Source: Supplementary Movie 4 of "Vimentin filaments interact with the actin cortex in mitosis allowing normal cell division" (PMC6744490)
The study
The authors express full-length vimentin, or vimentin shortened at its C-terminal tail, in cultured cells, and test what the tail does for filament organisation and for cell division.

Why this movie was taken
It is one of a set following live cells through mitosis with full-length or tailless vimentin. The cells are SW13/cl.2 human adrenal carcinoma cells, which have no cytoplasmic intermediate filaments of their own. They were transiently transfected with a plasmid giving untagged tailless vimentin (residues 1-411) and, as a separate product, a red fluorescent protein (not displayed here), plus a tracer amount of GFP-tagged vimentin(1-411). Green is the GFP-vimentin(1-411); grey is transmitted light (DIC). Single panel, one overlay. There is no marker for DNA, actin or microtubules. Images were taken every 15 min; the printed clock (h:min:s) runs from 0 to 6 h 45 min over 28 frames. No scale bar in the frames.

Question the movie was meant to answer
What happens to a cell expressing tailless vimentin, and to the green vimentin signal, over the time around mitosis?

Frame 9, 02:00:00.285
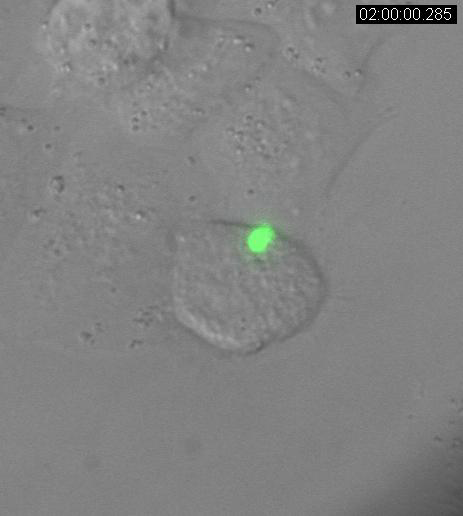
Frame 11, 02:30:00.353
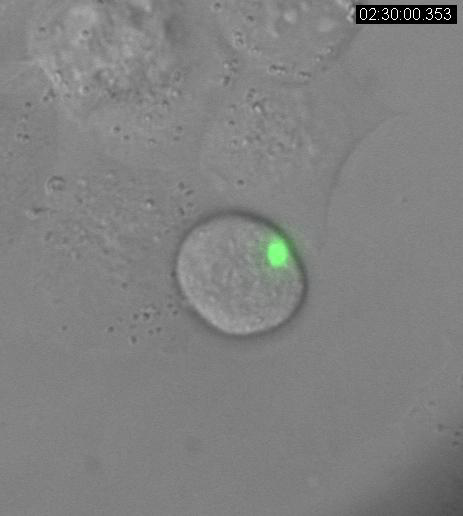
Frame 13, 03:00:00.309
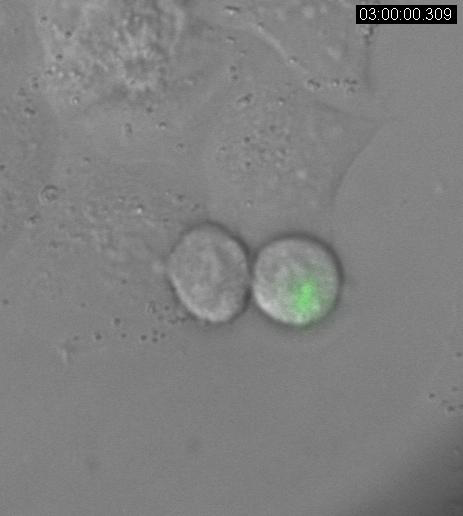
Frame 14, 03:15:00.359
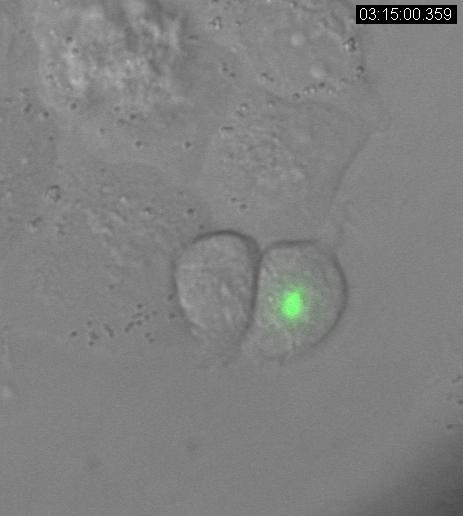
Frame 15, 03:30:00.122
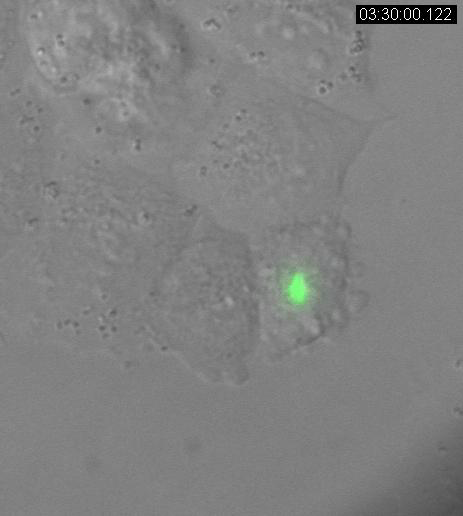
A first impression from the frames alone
The aggregate becomes diffuse and dim only around anaphase and cytokinesis, then is compact again within 15 min. Seen: a dense oval at 2:30 becomes a dim patch spread along the cortex at 2:45 and an uneven, mottled patch at 3:00. A compact core is back at 3:15, while cell outlines and substrate granules stay sharp. Established: mitotic kinases can loosen vimentin through its head domain, which vimentin(1-411) keeps. Inference: the mass may open briefly at one stage of mitosis and repack on exit, so the aggregate would be regulated and not inert. Simple blur should not lower the total signal unless optical sectioning or the display threshold discards the spread light. Mechanical lifting in the tall cell therefore remains a strong rival.

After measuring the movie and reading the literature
Dimming of vimentin clump probably reflects focus
In one dividing cell a bright clump of shortened vimentin looks dim and spread out for two frames, which is most simply a still-compact clump lifted out of focus, although its height was never recorded and a brief loosening is not excluded.

The deciding test, a z-stack of this cell, does not exist. What follows is the best reading of one event in one cell.

The change is real on screen. In frames 12 and 13 the green mass loses about half its displayed peak (135 to 70-80) and, against frame 11, about a quarter of its displayed sum, widens slightly, and regains a clipped core at frame 14. Bleaching, lamp changes, repeated frames and whole-field focus drift are ruled out. The patch is smoother, not mottled.

The biological reading, that the mass opens and repacks, is not supported. The cell is then a tall sphere while the picture stays focused near the substrate. A clump carried upwards would blur and sharpen again as the daughter flattens, which is when recovery is seen. The height itself is inferred.

The reader argued that blur should not lower the total. Movie 11 (vimentin(1-448)) tests this by one accidental focus shift. Both measured interphase clump regions (2 of 2) fall in peak (143 to 23; 105 to 31) and to about half their displayed sum, then recover on refocusing; the rounded cell's clump (1 of 1) does the reverse. Defocus with a clipped black level is therefore sufficient. The source paper's Fig. 2a prints the same moment as frame 13, and its green-only panel shows a compact two-lobed body, though panels may differ in scale. Fixed mitotic cells keep packed bundles. The text reports only asymmetric inheritance.

Several measurements weigh the other way. Frame 11 is already round yet compact. Movie 8 has a one-frame dip just before two cells appear (peak 141, 103, 136) with a steady neighbour, a smaller event of the same form. In Movie 3, the same construct, a rounded cell's clump fades far beyond the half lost in the defocus control. In Movie 11 the clump is also dim in the spread cell at frame 1, and recovery after division takes over an hour. The full cycle repeats in 0 of 5 opened movies, only one of which has this construct, and wild-type movies were not opened.

Mitotic phosphorylation of the vimentin head is established (PMC3861614) and could loosen the mass. I put that at about 11% for Movie 4. Nothing is left as new beyond this untested idea. Shown: dimming, constant substrate focus, the Movie 11 focus effect. Untested: the clump's height and any kinase mechanism.

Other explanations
(a) Regulated loosening through head-domain phosphorylation, then repacking (about 11%). Needed tests: z-stack, phospho-site mutants, kinase inhibitors, FRAP; none can be run here. For: mitotic head phosphorylation of vimentin is established (PMC3861614), the mutant keeps its head, and Movies 8 (dip) and 3 (fade) are compatible. Against: the clump is compact in the rounded frames 10-11; the patch is smoother, not fragmented; Fig. 2a shows a compact body at frame 13. Not excluded.
(b) Passive flattening, stretching or rotation of an elongated bundle (about 9% as main cause; likely a minor part). For: two-lobed shape in frame 13. Against: would not easily halve the peak and restore it in 15 min.
(c) Bleaching, lamp drop, duplicated frames: rejected; signal recovers and DIC is stable.
(d) Focus drift of the whole field: rejected for Movie 4; substrate sharpness is flat.

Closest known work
Nearest: PMC6744490 (source, opened): same cell; persistent packed bundles and asymmetric inheritance; no opening cycle. PMC1750924 (opened): aggresomes with a vimentin cage pass through mitosis into one daughter; same inheritance, different protein, no opening and repacking in passages read. PMC3861614 (opened): mitotic phosphorylation of vimentin head sites and filament bridges when they are mutated; the reader's mechanism, for filaments and not tailless clumps. PMC1090566 (opened; no match for mitosis or focus): GFP aggregates that change shape with microtubules. Five searches found no tailless vimentin clump dissolving and re-forming at mitosis. Left as new: nothing shown; only the untested loosening idea.

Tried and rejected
Bleaching, illumination drop, duplicated frames, whole-field drift. Released green in the cytoplasm: none seen, a weak negative because black is clipped. Blur fit: R2 0.955 for the main movie and 0.90-0.92 for known defocus; it does not discriminate. Movies 8 and 13 as proof that clumps stay compact at cytokinesis: withdrawn as a test, since clump height there is unknown; Movie 8 dips at frame 16 and dims again at frames 18-19 (peak 136 to 80, half-area 274 to 484), and Movie 13 keeps peak 140-168 but its sum falls from 93-108k (frames 1-4) to 76-81k (frames 5-9).

